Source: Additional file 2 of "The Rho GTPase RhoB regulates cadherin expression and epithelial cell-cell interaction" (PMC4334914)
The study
The authors use siRNA to deplete RhoB, a Rho-family GTPase found at the plasma membrane and on endosomes, in cultured human prostate cancer cell lines (DU145 and PC3), and test whether this affects cell-cell contacts, adhesion proteins and migration.

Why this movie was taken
It examines contacts between living PC3 cells, a mesenchymal-like line in which regions of cell-cell contact are normally transient and not very frequent. Phase contrast timelapse, with no fluorescent marker. Two separate fields are shown side by side: left, labelled siControl, cells transfected with non-targeting siControl-1 siRNA; right, labelled siRhoB, cells transfected with siRhoB-2 siRNA. The printed clock runs from 0 to 74 min over 75 frames, so about 1 min per frame. Scale bar 50 µm. The time between transfection and filming is not stated for this movie.

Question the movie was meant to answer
How do PC3 cells behave when they touch one another, and does this differ between control and RhoB siRNA?

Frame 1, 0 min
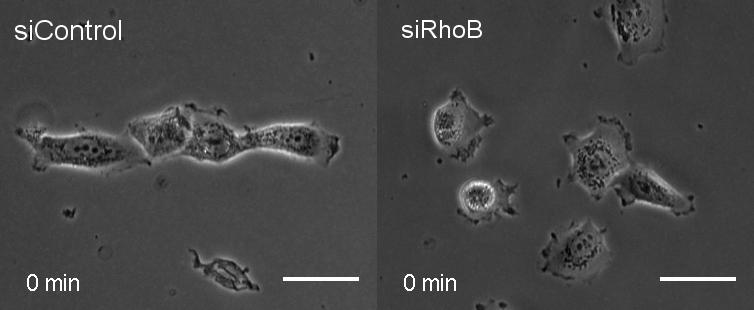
PC3 cells are mesenchymal-like prostate cancer cells that crawl singly, pushing out actin-driven lamellipodia and ruffles at the front, gripping the substrate through integrins and pulling up the rear by actomyosin contraction. When two meet, cadherin adhesion may hold them together, while local Rac and Rho signalling decides whether their edges keep protruding or withdraw. In PC3 cells such contacts are usually short-lived. RhoB acts at the plasma membrane and on endosomes, and in other work it affects the trafficking of adhesion and signalling proteins, so its depletion could change how long contacts last or how cells separate.

At the start, four control cells already form a chain joined end to end, the middle two broadly apposed or overlapping, with dark ruffles at the free ends of the outer cells. A thin, shrivelled body nearby is probably a dying cell or remnant. In the RhoB siRNA field most cells stand apart and only one pair touches, a broad, spread cell meeting the tip of an elongated one. Several cells ruffle at multiple corners, and one has a rounded, thick body yet still extends a ruffling lamella, so it is probably poorly spread rather than mitotic. These are different fields with different starting layouts, so the contrast is not yet evidence of a RhoB effect; what matters is how long contacts persist.

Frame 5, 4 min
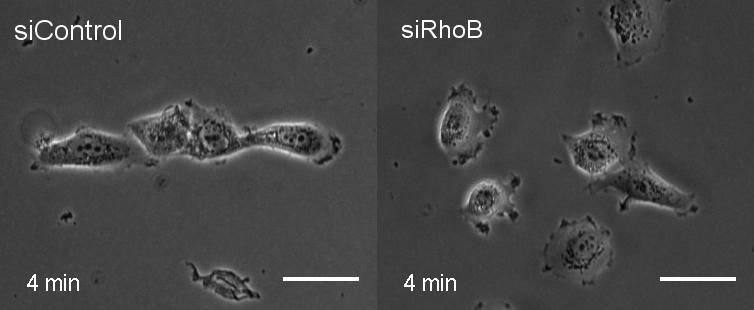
The touching pair in the RhoB siRNA field rearranges abruptly without coming apart. Between 3 and 4 min, the broad cell pulls in its tapered end beside the partner, and its body becomes compact and bright-edged, so thicker. A one-minute recoil suggests that actomyosin tension overcame a substrate adhesion, or part of the cell-cell junction, faster than a lamellipodium would normally withdraw. The elongated partner's thin edge now reaches into the vacated space below it, while the two still touch or overlap. Contact has therefore not stopped protrusion there.

The rounded neighbour loses much of its bright halo while ruffling at several corners, which supports spreading rather than mitosis.

In the control chain, all junctions persist. The outer cell at one end withdraws its free tip, also mainly between 3 and 4 min, and its body shortens. Sudden retraction thus occurs in both fields, and four minutes is too short to compare contact lifetimes.

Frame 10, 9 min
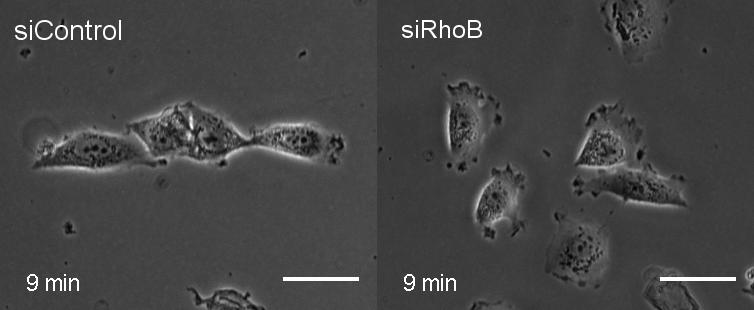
The RhoB siRNA cells are sorting themselves into fronts and rears, and the touching pair takes part without clearly separating. The broad cell draws in its remaining side corner by 6 min, then settles into a wedge with a smooth, straight, bright rear and a ruffling lamella on the opposite side. This is the layout expected when actomyosin tension holds the rear and Rac-driven actin assembly pushes the front. Its partner slides farther along its base, with ruffles building at the advancing tip while the far end tapers like a tail. Contact is still not stopping protrusion, though a bright boundary now lies between the bodies, so the remaining contact may be limited to thin lamella.

The formerly rounded neighbour flattens and polarizes, confirming that it was spreading.

The control chain stays joined. One outer cell's process creeps farther beneath its neighbour, and a sharper bright line between the middle two could be thickened edges or a small gap. Neither field yet shows a clear separation.

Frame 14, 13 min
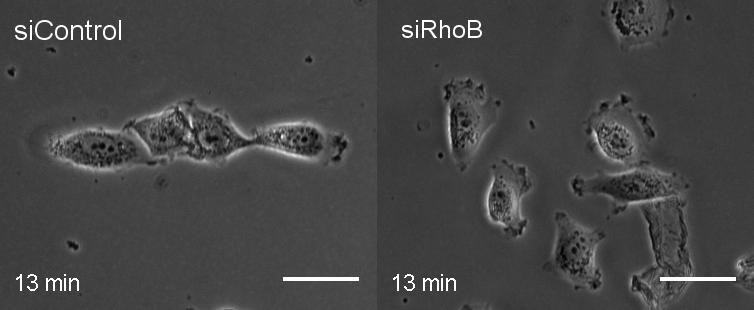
The cells near the RhoB siRNA pair release their trailing edges in quick recoils. The elongated partner withdraws its tapered tail between 9 and 10 min. The broad cell then loses its straight, pointed rear between 10 and 11 min, and its body rounds up behind a still-ruffling lamella. This fits actomyosin tension breaking rear adhesions. The two bodies are now less broadly apposed, but thin lamella and a ruffle still lie between them, so full separation is not established. The partner soon ruffles where its tail had been, so its polarity is not fixed.

The translucent, crumpled sheet reaching this partner has no visible nucleus and travels about 10 µm per minute without a lamellipodium, so it is probably drifting cell debris, not a new cell-cell contact.

In the control chain, the outer cell beside the broad overlap also retracts its free tip between 9 and 10 min, yet every junction holds, including the narrow bridge. The bright line between the middle two weakens, which argues against a widening gap.

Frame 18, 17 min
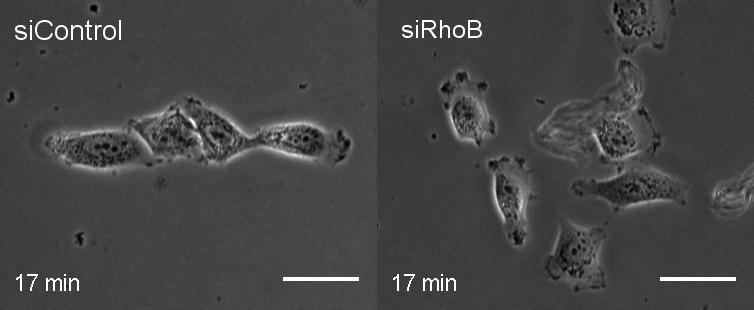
The RhoB siRNA pair is now nearly apart, joined at most by a thin link. The broad cell's base stays bright-edged and its lamella keeps ruffling on the opposite side. A narrow strip of open substrate appears to separate it from the elongated partner, spanned only by a small dark process. This could be a last adhesion or just a ruffle reaching across, so separation is likely but not proven.

The crumpled sheet sweeps over both cells within about three minutes without dragging or reorienting them, which strongly supports drifting debris and makes the contact hard to judge at 15–16 min. Farther off, an isolated cell snaps in its pointed rear between 16 and 17 min and rounds up behind active ruffles. Such recoils therefore do not need a neighbour.

The control chain keeps every junction. Between 16 and 17 min one middle cell narrows into a slanted spindle, and the bright line beside it sharpens again, probably reflecting changing edge thickness or tension rather than a steadily opening gap. The bridge to the outer cell survives this reshaping.

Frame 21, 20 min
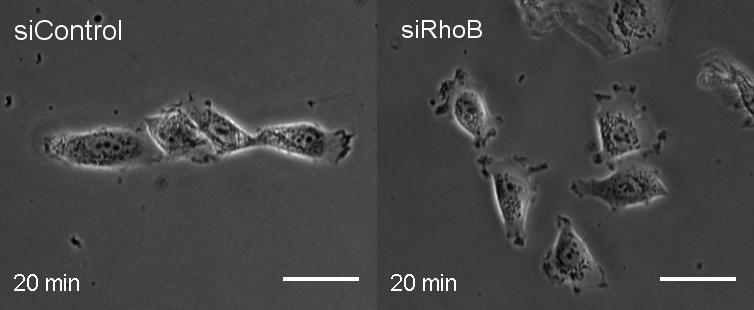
The RhoB siRNA pair keeps re-engaging at its margins instead of parting cleanly. With the sheet gone, the broad cell shows a taut, bright-edged base and side, and its lamella spreads mostly away from the partner, breaking into ruffling corners. Yet the elongated partner's thin upper edge still reaches toward that base, with small ruffles between them, so my 17 min view that separation was likely now looks less secure. The partner draws in its far tip over 18–20 min, leaving a blunt, bright edge that suggests actomyosin tension has replaced protrusion there.

Nearby, the isolated cell that snapped in its rear at 16–17 min pushes a new ruffling corner out at that same end from 18 min, so the end has switched from retracting to protruding. It faces a neighbour that is broadening into a fan-shaped front, and the two ruffling margins come close without clear contact. Another, untouched, narrows sharply between 19 and 20 min as its corners retract.

In the control chain, the middle cell pulls its upper corner about 10 µm away from the outer cell, mainly from 18 min. That junction shrinks to, at most, thin lower lamella. The middle two still overlap and the narrow bridge holds, so control contacts also remodel.

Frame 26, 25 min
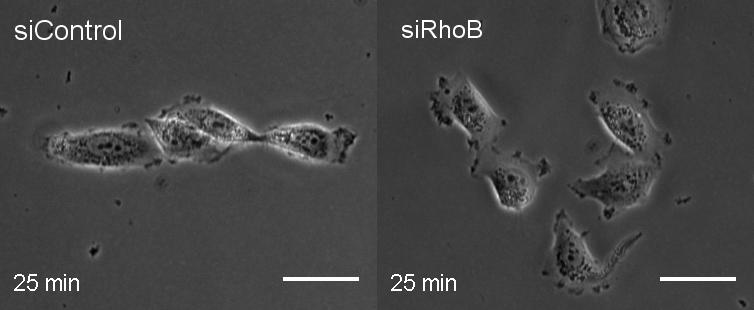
The RhoB siRNA pair is shifting its contact rather than ending it. The partner's pointed end recoils between 21 and 22 min while its upper lamella keeps advancing toward the broad cell. Between 23 and 24 min the broad cell loses the rear corner beside the partner, and its body swings into a slanted ellipse with one smooth, bright rear edge. Thin strands left there look like retraction fibres, which fits tension breaking rear adhesions. On the far side its ruffling lamella meets or overlaps the partner's edge, so the 17 min idea that they were separating is further weakened.

Nearby, two protruding margins meet: the fan-shaped cell's lamella and its neighbour's re-extended ruffling corner touch by 22–23 min and then appear to overlap, a new contact. Neither margin collapses. The fan cell's tail then snaps in between 24 and 25 min and its body rounds, so front contact does not prevent rear release.

The strip beside the lowest cell arrives within about a minute, too fast for protrusion, so is probably drifting debris.

In the control chain, one middle cell slides farther across its overlapping neighbour. As its lower edge withdraws from 21 min, a thin ruffled lamella and a dark strand come into view beside the narrow bridge, which holds; their owner cannot yet be told.

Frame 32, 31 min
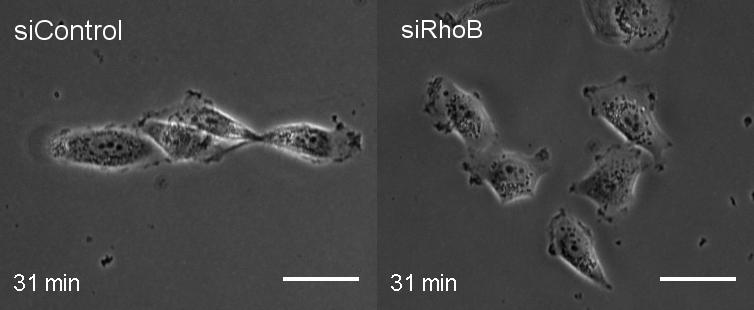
The RhoB siRNA cells rebuild contacts as they repolarize. The elongated partner stays stretched to a point beside the broad cell until 28 min, then recoils that corner by 29 min, leaving a taut, bright side. At the same time its upper edge spreads a ruffled lamella that reaches the broad cell's straight rear by 31 min. The partner thus loses one attachment while broadening its contact, probably through local Rac-driven actin assembly; its cadherin content cannot be judged here.

In the other pair, the rounded follower flattens again into a many-cornered shape and still overlaps its neighbour's lamella, whose ruffles on that side fade to a smooth edge by 31 min. The lowest cell, without a clear neighbour contact, loses its broad lower ruffles and narrows into a tail while ruffling at the opposite end, so polarization needs no contact.

The strip leaves the field within minutes, confirming drifting debris.

The control chain remains joined. The middle pair extends ruffled lamella, probably mainly from the spindle-shaped cell reaching past its neighbour, back toward the outer cell whose junction had shrunk. The thin strand beside the narrow bridge persists with small ruffles on its edge. Contacts persist in both fields.

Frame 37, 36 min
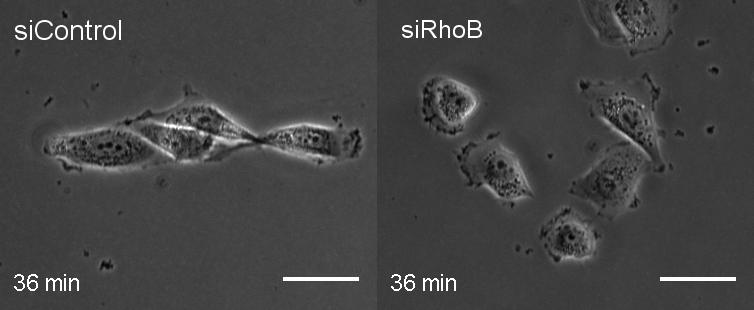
The RhoB siRNA cells now give the movie's first clear separation, and rear retraction by one cell drives it. In the newer pair, the leading cell draws in the margin facing its follower between 32 and 33 min. Its body rounds up with a bright, smooth rear, and open substrate widens between the two by 36 min. The contact formed at about 22–23 min, so it lasted roughly 10 min.

The follower is not visibly repelled. It withdraws its opposite ruffling corner between 33 and 34 min, gathers its ruffles toward the departing neighbour and forms a pointed tail behind. Actomyosin tension in the leader probably overcame its rear adhesions and a weak junction. The untouched lowest cell also loses its tail between 32 and 33 min and rounds up, so this needs no contact signal. In other work, RhoB-depleted PC3 cells spread poorly, ruffle actively, round up often and suddenly retract old protrusions (PMC3376739), which fits this behaviour.

The older pair stays joined, so contacts within this field differ in lifetime. The control chain also holds, while one outer cell pushes a narrow tip from its free end at 34–36 min. One separation cannot establish a RhoB effect.

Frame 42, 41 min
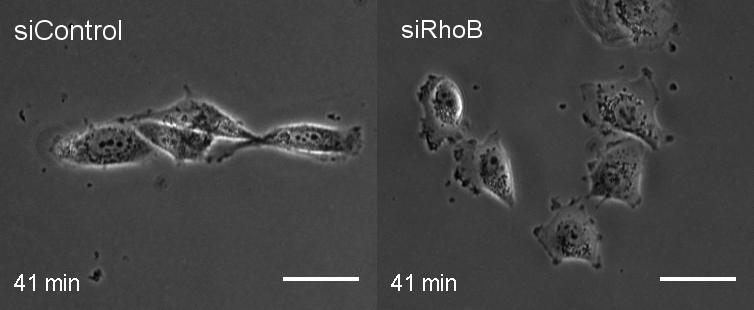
The separated RhoB siRNA pair is coming back together, so the earlier break did not leave the cells avoiding each other. The former leader keeps its smooth, bright rear but spreads a ruffling lamella toward the follower. From about 39 min their ruffled margins meet or nearly meet, and both still ruffle at 41 min, giving no sign of contact-induced collapse. Whether cadherin adhesion has formed cannot be judged.

In the older pair, the broad cell's long tail and the elongated partner's opposite pointed corner both recoil between 39 and 40 min, leaving two compact bodies that still touch along a bright boundary. The near-simultaneous release could mean tension passes through their contact, though coincidence is possible. The rounded lowest cell re-spreads into several corners, and its ruffles approach the partner's base, perhaps starting another contact.

The control chain keeps its junctions, including the narrow bridge. In the bridged outer cell, the broad ruffles at the free end begin to shrink, while the thin lamella on the chain side of the bridge, lying beside the middle pair, carries dark ruffles by 39–41 min and now looks continuous with this cell's neck. It may be starting to move its front from the free end to the contact side. Control contacts so far look steadier, but a different cell arrangement could explain this.

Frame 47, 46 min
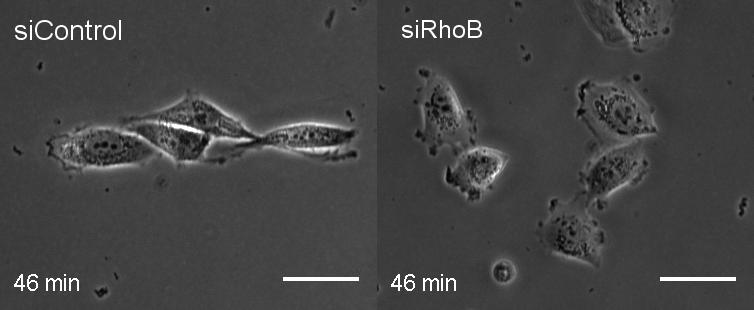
The RhoB siRNA cells keep making contacts while releasing their rears elsewhere. In the reunited pair, the follower's pointed tail recoils between 41 and 43 min and its body rounds up, with a bright, thick rear. The former leader then flattens, loses its smooth, bright rear and spreads a ruffled lamella that meets or overlaps the follower. Neither margin collapses, so renewed contact is probably being widened by continued actin-driven protrusion.

The older pair's partner loses its lower outer corner between 42 and 43 min and swings into a slanted ellipse. Its remaining lower tip stays linked to the lowest cell's ruffles, supporting the possible contact noted at 41 min. The broad cell draws in an upper corner between 44 and 45 min, then shortens its pointed outer corner between 45 and 46 min, yet thin lamella still seems to bridge it to the partner.

The small sphere drifts in at roughly 15 µm per minute, so it is probably a floating cell or debris.

The control chain holds while the bridged outer cell reverses its polarity. Its broad free-end ruffles vanish by 45 min and that end narrows into a spindle, leaving a thin strip of its former margin alongside, while the lamella beyond the bridge widens and ruffles beside the middle pair. Rac-driven assembly has probably shifted to the side in contact, so touching neighbours attracts protrusion here rather than stopping it.

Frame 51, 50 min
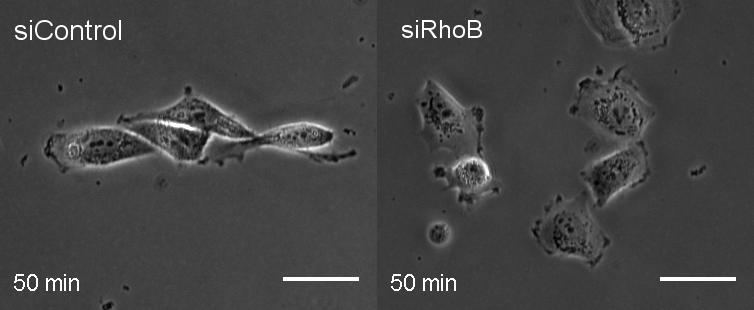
Rear release and contact-directed protrusion continue together in the reunited RhoB siRNA pair. The former leader's ruffles fade along one side of its lamella by 48 min, leaving a smooth, concave edge, while its other side extends a thin, ruffled process that reaches the follower by 49-50 min. Actin assembly has probably shifted sideways rather than stopped on contact. The follower then recoils its pointed corner between 49 and 50 min and rounds up sharply, still ruffling on its far side, yet thin lamella appears to keep the two joined.

In the trio, the broad cell draws in its pointed corner between 46 and 47 min and ruffles on the side away from its partner. The partner narrows, so both its contacts now look confined to corners, and their strength cannot be judged.

In the control chain, the two outer cells polarize in the same overall direction. The bridged cell's free tip, now its tail, recoils by roughly 15 µm, mostly between 49 and 50 min, while its lamella keeps ruffling beside the middle pair; the bridge survives. At the other end, the outer cell spreads a broad ruffling lamella at its free margin and begins to taper where it meets the chain, so one outer cell protrudes toward its neighbours and the other away.

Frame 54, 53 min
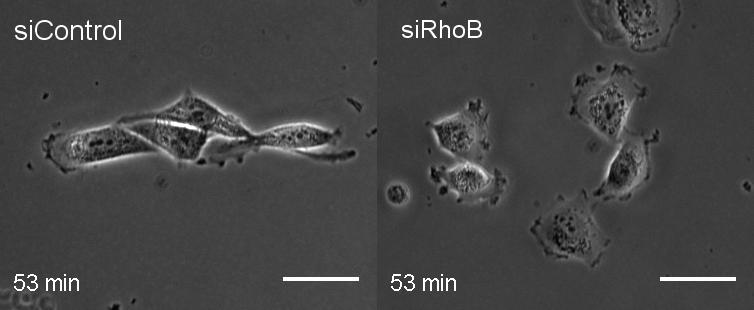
The RhoB siRNA trio loses one link through rear recoil, then quickly starts to rebuild toward it. Between 50 and 51 min the elongated partner snaps in its lower corner and rounds up, bright-edged, opening a gap to the lowest cell. That corner contact, suspected since 41 min, was therefore brief and probably weak. By 53 min the partner has re-spread and sends a ruffled tip back toward the lowest cell, without clearly touching. The lowest cell barely moves. Meanwhile the broad cell narrows to a point at the partner, whose ruffles meet or nearly meet it, so this older contact is now a small corner at most.

In the reunited pair, the former leader recoils its far pointed end by roughly 15 µm, also between 50 and 51 min, then thickens beside the re-spreading follower while ruffling on the other side. The two bodies lie closer, again consistent with actomyosin-driven rear release without contact loss.

The control chain holds. A small ruffle returns at the bridged cell's free tip, but its larger ruffles stud the lamella under the chain, and the opposite outer cell keeps a broad ruffling margin facing away.

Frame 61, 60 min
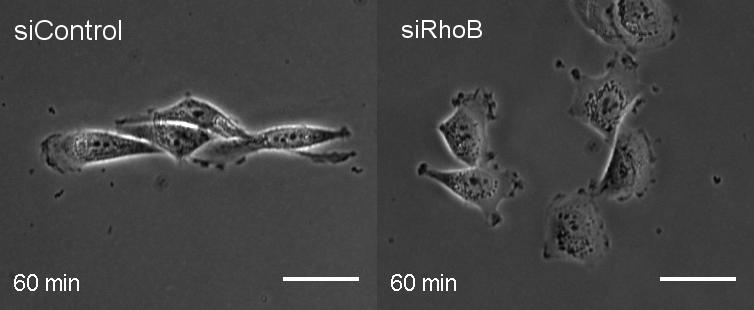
The RhoB siRNA trio rebuilds and enlarges its contacts and begins to recruit a fourth cell. From about 55 min the elongated partner drives a thin, bright process up beside the broad cell, turning their small corner contact into a side-by-side overlap, while its far side keeps a ruffling lamella. Its lower tip reaches the lowest cell's ruffles by 55-56 min and stays, so the link lost at 50-51 min is probably re-formed. The broad cell's upper lamella and the uppermost cell in the field also ruffle toward each other, and their margins meet or nearly meet by 59–60 min. Contact still does not silence protrusion, and broken contacts can return within minutes.

In the reunited pair, the thick cell flattens by 56 min and stretches between a slim, knob-tipped process and a ruffling fan on the opposite side. Its neighbour recoils its outer corner by nearly 10 µm between 59 and 60 min, yet the two remain joined at a corner.

The control chain also remodels without breaking. One outer cell finishes tapering its contacting end between 54 and 55 min while its free front ruffles. The bridged cell's lamella thickens beside the middle pair and granular cytoplasm continues through the bridge into it, so the bridge now looks like this cell's own neck leading into its front.

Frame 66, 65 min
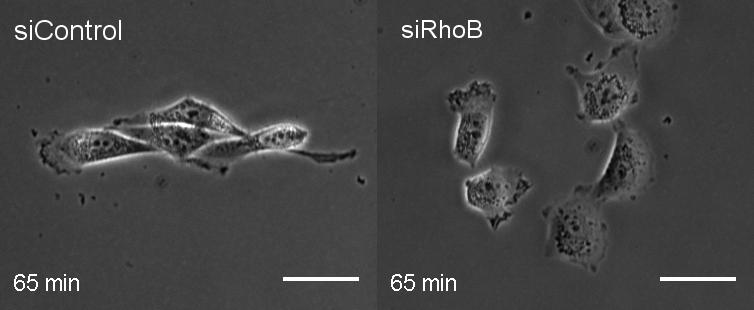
Rear release now strips away RhoB siRNA contacts that protrusion had just enlarged. In the reunited pair, the cell with the knob-tipped process recoils it by roughly 30 µm between 63 and 64 min and rounds up, bright-edged, while its opposite fan keeps ruffling. Its neighbour has meanwhile polarized, with a smooth-sided body, a ruffling front facing away and a tapered rear toward the contact. By 65 min only that fine tip reaches the gap, so the two may be parting.

In the trio, the partner's process beside the broad cell shortens, then the broad cell draws in its pointed base between 64 and 65 min. Their overlap is reduced to a corner at most; the link to the lowest cell holds. At its other end the broad cell gains a contact: its lamella meets and overlaps the uppermost cell's edge over 61–65 min. It therefore swaps neighbours, releasing one side as it protrudes onto another.

The bridged control cell also snaps in its free tip by about 25 µm between 64 and 65 min, yet its bridge survives. Because its front now lies beside the middle pair, this is rear release by a cell moving into the chain, not a pull away from it. The strip stays extended behind it as a separately anchored tail. Such recoils occur in both fields; contact outcomes still differ.

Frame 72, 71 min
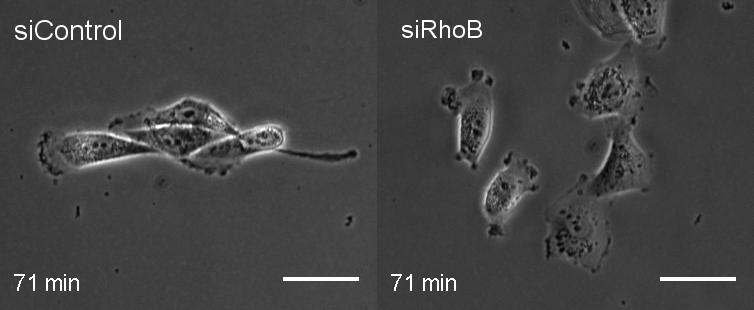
The reunited RhoB siRNA pair separates, the second clear break in this field, about 25-28 min after re-contact. Open substrate appears by 66-67 min and widens to more than 10 µm. The rounded cell does not chase its neighbour: from 68 min it elongates, its rear smooth and bright toward the neighbour, and ruffles build at its far end and side. Its neighbour keeps its tapered rear toward the gap while its front splits into ruffling knobs. Both are now polarized apart, which probably drives the parting. This could be contact repulsion, which other work ascribes in colliding PC3 cells to EphA signalling through RhoA (PMC4058079), but that was not evident at 36 min.

The trio stays linked and is now a chain of four: the broad cell's lamella on the uppermost cell draws out into a taut, pointed attachment. The broad cell also draws in its long side corner over 67-70 min, ruffles still meet its base, and the lowest cell extends lamella alongside the partner.

The control chain stays whole. The bridged cell's body moves roughly 15 µm into the chain behind its ruffling front, completing the advance prepared by tail release, and the strip remains as a thin anchored tail. Control contacts have outlasted this pair's, but from different starting arrangements.

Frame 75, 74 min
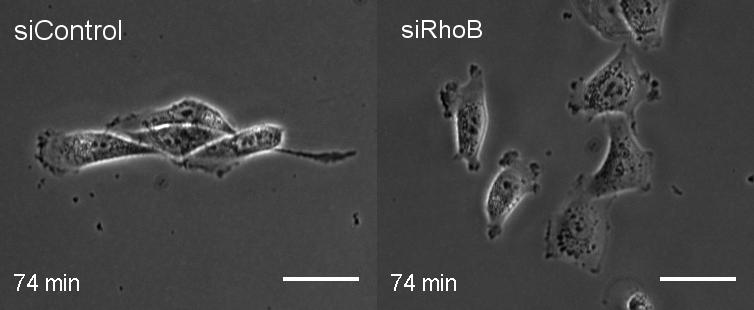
The separated RhoB siRNA pair stays apart but no longer looks like a retreat. The upper cell stretches its front lengthways and keeps its tapered rear in place, yet that rear tip now carries a small ruffle. The rounded neighbour builds a ruffle at the corner facing it, narrowing the gap by a few micrometres. This weakens the repulsion idea at 71 min: actin assembly is not held away from the other cell on either side.

In the four-cell group, the broad cell ruffles at both side corners over a taut, bright base, leaving only thin lamella to link it to the partner, while its opposite end stays drawn to a point on the uppermost cell; the lowest cell remains joined.

In the control chain, the bridged cell's body flattens and loses its rounded, bright outline behind a broad ruffling lamella that lies along the middle pair. Its narrow link has become a broad contact because the cell has advanced into the chain.

Over 74 min, control contacts remodelled without clear separation, while RhoB siRNA contacts broke and re-formed, and some were gained. That fits less stable contacts after RhoB depletion, but one field each, with different starting layouts, cannot establish it.

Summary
PC3 cells move by pushing out ruffling lamellae, probably through Rac-driven actin assembly, and releasing their rears in abrupt recoils, probably powered by actomyosin. A contact lasts if adhesion or continued protrusion withstands that pull.

The control cells began as a chain of four and stayed together. One junction shrank at 18–20 min and lamella reached back across it by 31 min. The bridged outer cell reversed polarity toward its neighbours: its free-end ruffles vanished by 45 min, a lamella grew beside the middle pair, its tail recoiled at 49–50 and 64–65 min, and its body followed into the chain. The other outer cell polarized outward but stayed attached.

The RhoB siRNA cells repeatedly changed shape, polarity and partners. One pair met at 22–23 min, separated by 36 min, re-met at 39–41 min and parted again at 66–67 min. In the trio, the broad cell and its elongated partner narrowed and rebuilt their contact without proven separation; the partner's link to the lowest cell broke at 50–51 min and re-formed by 55–56 min. The broad cell also joined the uppermost cell at about 60–65 min and stayed attached.

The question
The movie answers the question partly. Touching PC3 cells keep ruffling, slide over one another and retract their rears, without a consistent collapse or avoidance response. Control contacts lasted all 74 min. In the RhoB siRNA field, one pair separated twice (32–36 and 66–67 min) and the trio's lower link was lost and rebuilt (50–56 min). This fits shorter-lived contacts after RhoB depletion, but the original pair stayed largely connected and a new contact was gained. Abrupt recoils were also commoner in this field, so contacts may break because cells grip the substrate and spread less stably, not only because junctions are weaker. In other work RhoB-depleted PC3 cells have less surface β1 integrin, round up often and suddenly retract old protrusions (PMC3376739). One field per condition, an already joined control chain, separated siRNA cells at the start and some ambiguous thin contacts prevent a causal conclusion. Cadherin and RhoB levels are not shown.

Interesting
1. Rear release is often a one-minute recoil, with or without neighbours. By eye there are about twenty in five RhoB siRNA cells and about five in four control cells. Tension may build until adhesions fail together, and weaker integrin grip could make this commoner without RhoB. The events are clear; the cause is moderately likely, and chain anchorage could explain the control's calm. Image paxillin, β1 integrin and myosin II, and compare isolated cells in both conditions.

2. Separation does not produce lasting avoidance. The pair parted by 36 min and re-met by 41 min; after the second break, both facing ends ruffled at 74 min. PC3 collisions elsewhere show EphA–Vav2–RhoA repulsion (PMC4058079), so weak or incomplete contact inhibition is possible here, with low-to-moderate confidence. Track many controlled collisions in both conditions with Rac and Rho biosensors.

3. A control cell moved its front from free space to the contact side and advanced into the chain, the opposite of contact repulsion. I am confident that its tail withdrew and its body moved in; the lamella is probably its own, because cytoplasm runs through the bridge into it. Adhesion to neighbours may guide polarity. Label single cells' membranes and N-cadherin, and block cadherin adhesion to see whether the reversal is lost.

